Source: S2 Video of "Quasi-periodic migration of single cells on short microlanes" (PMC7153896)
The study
The authors print stripe-shaped fibronectin patterns (microlanes), surrounded by a cell-repellent PEG-coated surface, seed MDA-MB-231 human breast cancer cells on them, and film how single confined cells behave on stripes of different lengths and with differently shaped ends. They compare the recordings with computer simulations.

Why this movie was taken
It is the example for the shortest of five lane lengths (70, 120, 170, 220 and 270 µm; all 20 µm wide). It shows one cell, with no drug treatment described, in phase contrast (grey) overlaid with fluorescence of the nuclear stain Hoechst (blue), which is used to track cell position. The black rounded outline is not explained in the caption; it probably marks the edge of the microlane. Single panel. Images in these experiments were generally taken every 10 min over 36 h, but the interval for this file is not stated, and there is no printed clock or scale bar.

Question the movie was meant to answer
How do the shape and position of a single cell change over time on a 70 µm lane?

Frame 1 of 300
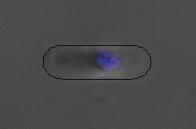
A single MDA-MB-231 breast cancer cell is confined to a fibronectin stripe about 70 µm long. Its integrins can grip the fibronectin, while the surrounding PEG offers almost no adhesion, so the cell can travel essentially only along one axis. In mesenchymal cells like this, Rac-driven actin polymerisation pushes a lamellipodium forward, new adhesions anchor it, and Rho-driven myosin contraction pulls the nucleus and rear along. Front and rear normally sustain each other, so the cell stays polarised and keeps its direction until something disturbs that state. A lane end does so because the front runs out of adhesive ground. The movie probes what happens when a lane is scarcely longer than a spread cell and its ends are always close.

The cell is already attached and elongated along the lane. The Hoechst-stained nucleus, roughly 15 µm across, sits several micrometres off the lane centre, and a darker stretch of cell body reaches from it toward the farther end. Toward the nearer end the contrast is too faint to show where the cell stops. This asymmetry suggests polarity, but the long side could be an advancing lamella or a trailing tail, and one frame cannot tell which.

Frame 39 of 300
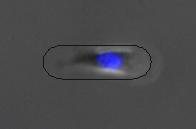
The cell settles a lamellipodium at the end opposite its long side, and its body then follows, which reverses its polarity. At first the thin sheets at both ends flickered. At the end nearer the nucleus a curved rim lay beyond the outline around frames 5–6, 11–13, 17–18, 21–22 and 27, but was withdrawn well inside it at 20, 25 and 30–31. The sheet at the far end tended to be clearest when this rim was weakest, which fits two fronts competing for a shared resource such as active Rac, actin or membrane; none of these is labelled. From frame 33 the rim stayed about 6–7 µm beyond the outline. Probably the sheet overhangs the PEG without firm adhesions, though the outline may be inexact.

The nucleus meanwhile drifted the other way, reaching the centre by frame 20 and lying 4–5 µm past it by 33. Only then, with the rim steady, did it move about 12 µm toward the new front within six frames, while the old side narrowed to a tapering tail. This delay, then rapid shift, fits tension building against rear adhesions until they partly give way, with myosin contraction pulling the body forward. Brighter edges beside the nucleus fit a thicker, tauter body.

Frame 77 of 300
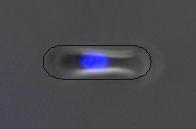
The cell's nucleus has shifted back toward the lane centre, while the cell still appears to hold both ends of its stripe. From about 9 µm off centre at frame 44 the nucleus first dropped back to about 2–3 µm by 47 as the tail thickened again. It then returned to about 12 µm by frame 52 and stayed within a few micrometres of there until about 65. After that it drew back, pausing near 7 µm from 67 to 72, and crossed the centre with a move of about 9 µm in the last six frames.

The tail behind it was not fully withdrawn. It thinned to a neck but ended in a broader patch near the far end, probably adhesions kept or a lamella re-forming there. The nucleus tapered toward this neck, which fits tension along it.

The likely process is a tug-of-war between two anchored ends, with actomyosin pulling the nucleus toward whichever side gains traction. The faint rim past the original leading end persists, so that front has not collapsed. This is a reversal of nuclear movement, but a completed switch of polarity is not yet shown.

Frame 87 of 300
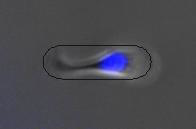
The cell did not complete a polarity switch: its nucleus has swung back toward the end where the faint rim overhangs the outline. The nucleus first kept moving the other way, reaching about 7 µm off centre by frame 80. It then reversed and travelled about 18 µm in seven frames, fastest around frames 82 to 85, ending roughly 11 µm past the centre.

That overhanging rim stayed visible throughout, so the front probably never disassembled, and actomyosin could pull the body to it without building a new lamellipodium. The other side thinned to a narrow stalk but still ends in a broader patch near its lane end, suggesting adhesions there have not let go. The concave edges between patch and body, and the nucleus drawn to a point toward the stalk, fit tension along it.

This strengthens the tug-of-war reading. What tipped the balance is not visible; weakened traction on the losing side or stronger pull from the persistent front would both fit.

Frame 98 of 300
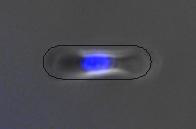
The cell is re-polarising: the side that was collapsing into a tail has become a spreading lamella, and the nucleus is following it. At first the earlier pull continued. The nucleus advanced about 5 µm more toward the overhanging rim by frame 92 and rounded up, while the far patch shrank into a compact knot and the stalk became thread-thin.

By frame 92 the stalk ended part-way along the lane, separated from the remnant near the far end, so the tail had probably let go. A broad, darker extension then grew out from the cell body at 93 and 94. By 95–96 the edge of its sheet lay only about 2–3 µm inside the lane end. It shows here as a dark band, because the contrast shades edges dark on this side of the cell and bright on the other. The nucleus had moved only about 5 µm by frame 95 and covered another 11 µm in the next three frames, ending near the lane centre.

The opposite side has narrowed, with concave edges, though its overhanging rim persists. Protrusion reaching the lane end before most of the nuclear movement fits Rac-driven spreading gaining traction before actomyosin moves the body, a stronger case for polarity reversal than the swing around frame 77.

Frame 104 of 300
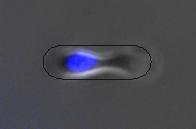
The cell's nucleus keeps moving toward the newly spread side, but the opposite side stays active, so the re-polarisation looks less complete than I suggested at frame 98. The nucleus travelled about 10 µm in uneven steps, with pauses near frames 100 and 102. It now lies about 10 µm past the lane centre and tapers toward a narrowing neck, consistent with actomyosin tension between two anchored ends.

On the opposite side, the overhanging rim became clearer and reached 2–3 µm farther out around frames 101 to 102, then dimmed again while staying in place. That fits a brief burst of lamellipodial actin assembly. Dark material gathered near that lane end by frame 101 and then shifted inward toward the neck. It is probably thicker cytoplasm drawn back by retrograde flow or contraction, while a thin lamella remains beyond it.

The side the nucleus is approaching shows no clear front advance, as expected if its sheet has already reached the lane end, so nuclear position alone does not show which end is leading.

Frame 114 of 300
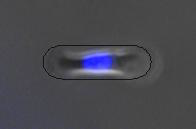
The cell is pulling its nucleus back toward the end with the overhanging rim, and this again looks like a shift in balance between two held ends rather than a new polarised run. The nucleus returned about 10 µm to the lane centre: a few micrometres by frame 106, little until 109, then a quicker step by 112.

The rim brightened and extended slightly around frames 106–107 and 111–112 and eased back between and after, with no net advance. These changes are small, at most a few micrometres, so repeated bursts of lamellipodial actin assembly and retraction are possible but weakly supported. Since the body moved toward it, that front probably has working adhesions, perhaps just inside the lane end.

The neck ahead of the nucleus widened, and the nucleus lost its tapered shape, suggesting more even tension. Behind it, a dark, narrowing stretch of cell body still reaches toward the other end, so that side has probably not detached.

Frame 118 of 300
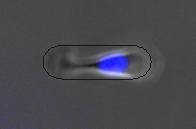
The cell keeps hauling its body toward the end with the overhanging rim, while the opposite end stays put and is drawn out into a tail. The nucleus moved about 10 µm, from the lane centre to roughly 10 µm past it: a small step by frame 115, almost no movement to 116, then faster through 117 and 118. The rim eased back slightly and reappeared marginally farther out at the end. The body is therefore catching up with an existing front, probably by actomyosin contraction against adhesions just inside that lane end.

The cell body behind the nucleus thinned from a broad neck to a narrow stalk, but its flared patch near the far end hardly moved, so adhesions there probably still hold. The nucleus is again drawn to a point toward the stalk and blunt toward the front, so the more even tension I inferred at frame 114 was brief. This closely repeats the swing before frame 87, but whether the tail will release is not yet shown.

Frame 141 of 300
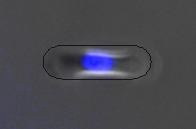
The cell repeats its earlier cycle: it pulls its body almost to the end with the overhanging rim, its tail gives way, and a rebuilt side brings the nucleus back. The nucleus first advanced another 5 µm or so, held about 15–16 µm past the lane centre from frames 123 to 130, and peaked near 17–18 µm at 131 while rounding up. The stalk fluctuated in width but still joined a dark knot near the far lane end until 131. At 132 a gap separated the knot from a dark swelling closer to the body, so the tail had probably broken or thinned beyond detection.

By frame 133 the knot was gone and a broad, diffuse extension ran out from the body, while the nucleus had retreated only about 3 µm. Its thin edge reached the lane end around 135, and the nucleus returned to the centre at a fairly steady 7 µm per four frames. Spreading before most of the movement fits renewed Rac-driven protrusion, here starting from the body rather than from the old end patch, followed by actomyosin pulling.

The nucleus lost its point and now lies between nearly straight, taut-looking cell edges, suggesting pull from both sides. The opposite rim is fainter but persists, so polarity has not clearly switched.

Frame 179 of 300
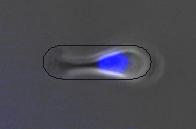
The cell is again shifting its body between two held ends, and it finishes strongly biased toward the end with the overhanging rim. The nucleus first drifted the other way in two small excursions: to about 5–6 µm by frames 148–149, back to about 2 µm around 153–157, then to 7 µm at 160. Thin sheets remained at both lane ends throughout this stretch. By 160 the side left behind had necked down behind a dark patch, a milder mirror image of the earlier tails, but it widened again as the nucleus returned to the centre by 166.

The nucleus then hovered within about 4 µm of the centre until 173, probably under balanced pull. The overhanging rim dimmed only slightly around 154–166 and kept its position, so this front neither disassembled nor clearly advanced before the nucleus moved about 11 µm in the last six frames. More traction at that standing front, or weaker grip at the other end, would both explain the move; neither is reported here. The dark sheet edge at the other end did weaken as the nucleus left.

The side left behind is now a thin stalk with a flared end, and the nucleus tapers toward it, consistent with tension on adhesions still holding.

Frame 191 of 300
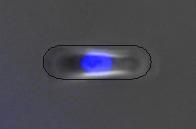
The cell completes another tail-thinning and respreading cycle, and this one shows well how the tail side is rebuilt. Its nucleus first advanced about 6 µm, slowing to a stop roughly 16 µm past the lane centre by frame 185. It rounded up while the stalk behind it thinned to a thread.

At 185 a diffuse dark patch appeared along the stalk close to the cell body. Between it and the remnant near the far end the thread was no longer distinct, so the tail had probably parted or become too thin to see. By 187 the patch was a broad extension growing from the body past the remnant, and by 189–190 the dark edge of its sheet had reached the lane end. Respreading here therefore probably begins as Rac-driven protrusion from the body, perhaps guided by what is left of the tail.

The nucleus then returned to the centre, accelerating from about 2.5 to 4.5 to 10 µm per two frames, as expected if new adhesions gave actomyosin increasing traction. The overhanging rim dimmed mainly during this return without clearly withdrawing, so any weakening of the old front came after the new protrusion had formed.

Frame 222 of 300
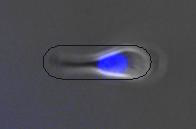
The cell briefly shifts its body toward the newly rebuilt side, stalls there, then hauls it back to the end with the overhanging rim. Its nucleus moved about 8 µm past the lane centre by frame 196, tapering toward a neck that ended in a dark, rounded patch on the side left behind. This mirrors the earlier tails, but the neck widened again by 201 and the patch fanned out, so this foothold probably never released and respread in place.

The nucleus hovered 4–8 µm off centre until 212, while thin sheet edges stood at both lane ends; this fits nearly balanced pull. It then travelled about 17 µm in ten frames. The overhanging rim flickered by a micrometre or two but showed no lasting advance before or during the move. Actomyosin pulling on adhesions already held at that end, or loss of grip at the other, explains the return better than renewed front growth.

The opposite side narrowed from a broad body to a thin stalk only after 212, and its sheet edge faded over the same frames, while faint material remains near its end. The nucleus, pointed toward that stalk, suggests those adhesions still bear tension.

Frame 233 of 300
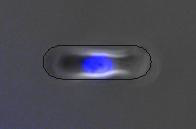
The cell repeats the cycle seen around frames 185–191, and again shows the new front growing outward from its body. The nucleus first advanced about 6 µm, mostly between frames 224 and 226, stopping roughly 16 µm past the lane centre. It rounded as the stalk thinned to a broken-looking thread, consistent with rear adhesions giving way and tension along the tail falling.

A diffuse patch spread beside the body at 227, with nothing distinct between it and the old tail remnant. By 229 it was a broad extension with a curved border still short of the remnant near the lane end. By 231 the dark edge of a thin sheet had reached the lane end, with the thicker body behind it. This strengthens the case for Rac-driven protrusion from the body, possibly permitted by tail release.

The nucleus followed, moving about 3 µm by 229, then 6 µm per two frames back to centre. The overhanging rim flickered but stayed about 6–7 µm beyond the outline, and that side is now necking with concave edges. Polarity is shifting, but the old front has not collapsed.

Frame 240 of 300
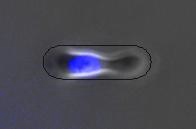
The cell is hauling its body toward the rebuilt front, but the side it is leaving still holds and keeps its rim, so the polarity shift begun by frame 233 remains incomplete. The nucleus stayed at the lane centre until 234, then moved about 5–6 µm by 238. A further step of about 3 µm at 240 coincides with an equal shift of the opposite rim, so it is probably movement of the image rather than of the cell. The dark cell body ahead of the nucleus shortened while the thin sheet edge stayed at the lane end, so the body is closing on ground already gained, probably by actomyosin pulling against adhesions near that end.

Behind the nucleus, the cell narrowed to a neck ending in a dark, rounded patch, much as at frame 196. That flare, and the nuclear taper toward the neck, suggest that this foothold still bears tension. The overhanging rim made no net advance, and its small fluctuations give no evidence that it slowed the haul.

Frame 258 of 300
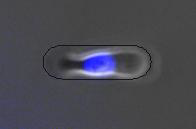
The cell abandons the polarity shift begun around frame 233 and brings its body back toward the end with the overhanging rim. Its nucleus moved about 10 µm to just past the lane centre, in uneven steps: roughly 2 µm by frame 243, a little more between 246 and 249, almost nothing until 255, then about 5 µm by 258.

The neck on that side stayed narrow through 246, then broadened into a wide cell body before the largest nuclear step. Its foothold therefore probably never released and respread in place, as after frame 196. The overhanging rim flickered but gained no ground, so actomyosin traction on held adhesions explains the return better than new front advance.

On the opposite side, the dark edge of the thin sheet still stood at the lane end around 246–252 but has since faded to about half its earlier strength, and the body has narrowed to a dark neck. That lamella has probably weakened. The nucleus, now tapering toward this neck and blunt ahead, suggests that the tension has reversed.

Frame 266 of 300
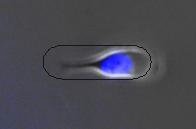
The cell completes the reversal of tension suggested at frame 258, hauling its body toward the end with the overhanging rim and drawing the opposite side into a tail. The nucleus advanced about 11 µm, to 12–13 µm past the lane centre, in steps at 259, 262 and 266 with little movement between. The rim and tail tip shifted the same way in some of these frames, so image jitter may exaggerate the steps, but not the net advance.

The dark neck behind the nucleus collapsed to a thin stalk mostly between 259 and 262, and the nucleus became sharply tapered toward it. A small dark knot persisted near the far end at 263, but only a faint stalk end is visible by 266. Its rear adhesions are probably weakening under actomyosin pull, though release is not shown. The leading rim ends brighter, as thicker cell body piles up behind it, but any gain in reach is within its usual flicker, so new front growth does not explain the haul.

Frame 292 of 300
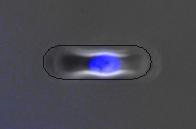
The cell completes its swing toward the end with the overhanging rim, holds there unusually long, then rebuilds its tail side and starts hauling the body back. The nucleus advanced about 6 µm by frame 270 and rounded up, then stayed roughly 15–19 µm past the lane centre until 284. It returned to about 13 µm by 288 and moved 8 µm more by 292, ending some 5 µm short of the centre.

The tail thinned to a faint thread and at 272–274 ended about midway, with no trace beyond it, so it had probably let go of the far end. Faint material, sometimes with a small knot, reappeared near that end from 275, so a thin process either reached out again or had been too thin to see. By 283–284 the stalk was thickening outward from the body, and by 285–286 a thin sheet edge stood at the lane end, while the nucleus had retreated only 2–3 µm. This fits protrusion from the body preceding the haul, as around 227–233, but at this end fresh contact may also have helped.

The nucleus has elongated again, consistent with renewed tension from both sides. The overhanging rim dimmed as the thick cell body drew away from it but did not lastingly withdraw, so the old front's retreat probably did not start the return.

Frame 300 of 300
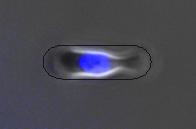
The cell continues hauling its body toward the respread side, and the end with the overhanging rim is becoming the tail. Its nucleus moved about 6 µm, ending 1–2 µm past the lane centre. It gained only about 2 µm, unevenly, through frame 297, then most of the rest by 299. In that faster phase the broad body behind it pinched to a neck with concave edges, ending in a dark flared patch. This fits actomyosin contraction stretching the cell between the new front and a foothold that still holds.

The thin sheet at the new front already reached to within about 2 µm of its lane end and did not clearly advance; the thicker cell body shortened toward it, so traction on ground already gained probably drove the move. The overhanging rim flickered without net change, so that end has not visibly let go.

The movie ends mid-swing. On this short lane the spread cell keeps thin sheets at both ends while its body shifts repeatedly between them, but this swing shows no clean, completed switch of polarity. Excursions look larger toward the overhanging rim, but the cell's own midpoint lies 4–5 µm to that side of the outline's centre, which accounts for most of the difference.

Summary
This single MDA-MB-231 cell repeatedly shifts its body between the two ends of its lane, usually keeping thin sheets at both. Actin-driven lamellipodia probably gain traction at the ends, and actomyosin then hauls the nucleus toward the stronger side, but neither was labelled. In other recordings these cells also have protrusions at both ends of a lane most of the time, and long-lasting protrusion at the back favours reversal [PMC11062138]. Until about frame 33 the sheets flicker, tending to take turns; the cell then commits to one end by 39. After that the nucleus swings back and forth. It makes deep excursions toward that end, peaking near 92, 131, 185, 226 and 270–283. In each, the opposite side thins to a stalk that breaks or fades from view (92, 132, 185, 226–227, 272–274). A broad lamella then reaches the lane end (about 95, 135, 190, 231 and 286) before most of the nuclear return. In excursions the other way (80, 104, 160, 196, 240) the foothold left behind necks but stays broad. The movie ends mid-swing at 300.

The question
The movie largely answers this for one cell. On the 70 µm lane the nucleus oscillates, 15–18 µm one way and 7–11 µm the other from the outline's centre, with irregular pauses and no long runs. Measured from the cell's own midpoint, the swings are about equal, roughly 11–15 µm each way. The cell's shape alternates between two-ended with a central nucleus (98), teardrop with a thin tail (179) and dumbbell-like with a neck (240, 300). When spread, it spans about 75 µm, so it fills the lane and mainly its body moves. Deep excursions recur every 40–55 frames; at the 10 min per frame shown on the companion 120 µm movie, that would be about 6–9 h, but this file's interval is not stated. One cell cannot show that lane length causes the behaviour.

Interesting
1. When spread, the cell reaches about 7 µm beyond one end of the outline but stops about 2 µm inside the other (clear). The outline is probably shifted by 4–5 µm, though a real overhang onto PEG is possible. Imaging labelled fibronectin would test it.

2. The collapsed side is rebuilt mainly outward from the body, just after the stalk breaks or becomes too thin to see (four cycles clear, the last less so). After shallow excursions the foothold instead respreads in place (196–201, 246–258). Tail release might permit new protrusion (moderate confidence). Paxillin and Rac-activity reporters, or cutting the stalk by laser, would test it.

3. The nucleus tapers toward the stalk and rounds as the stalk thins, so its shape may report tension (shape change clear, cause moderately sure). Traction-force imaging, blebbistatin or disrupting nucleus–cytoskeleton (LINC) links would test it.

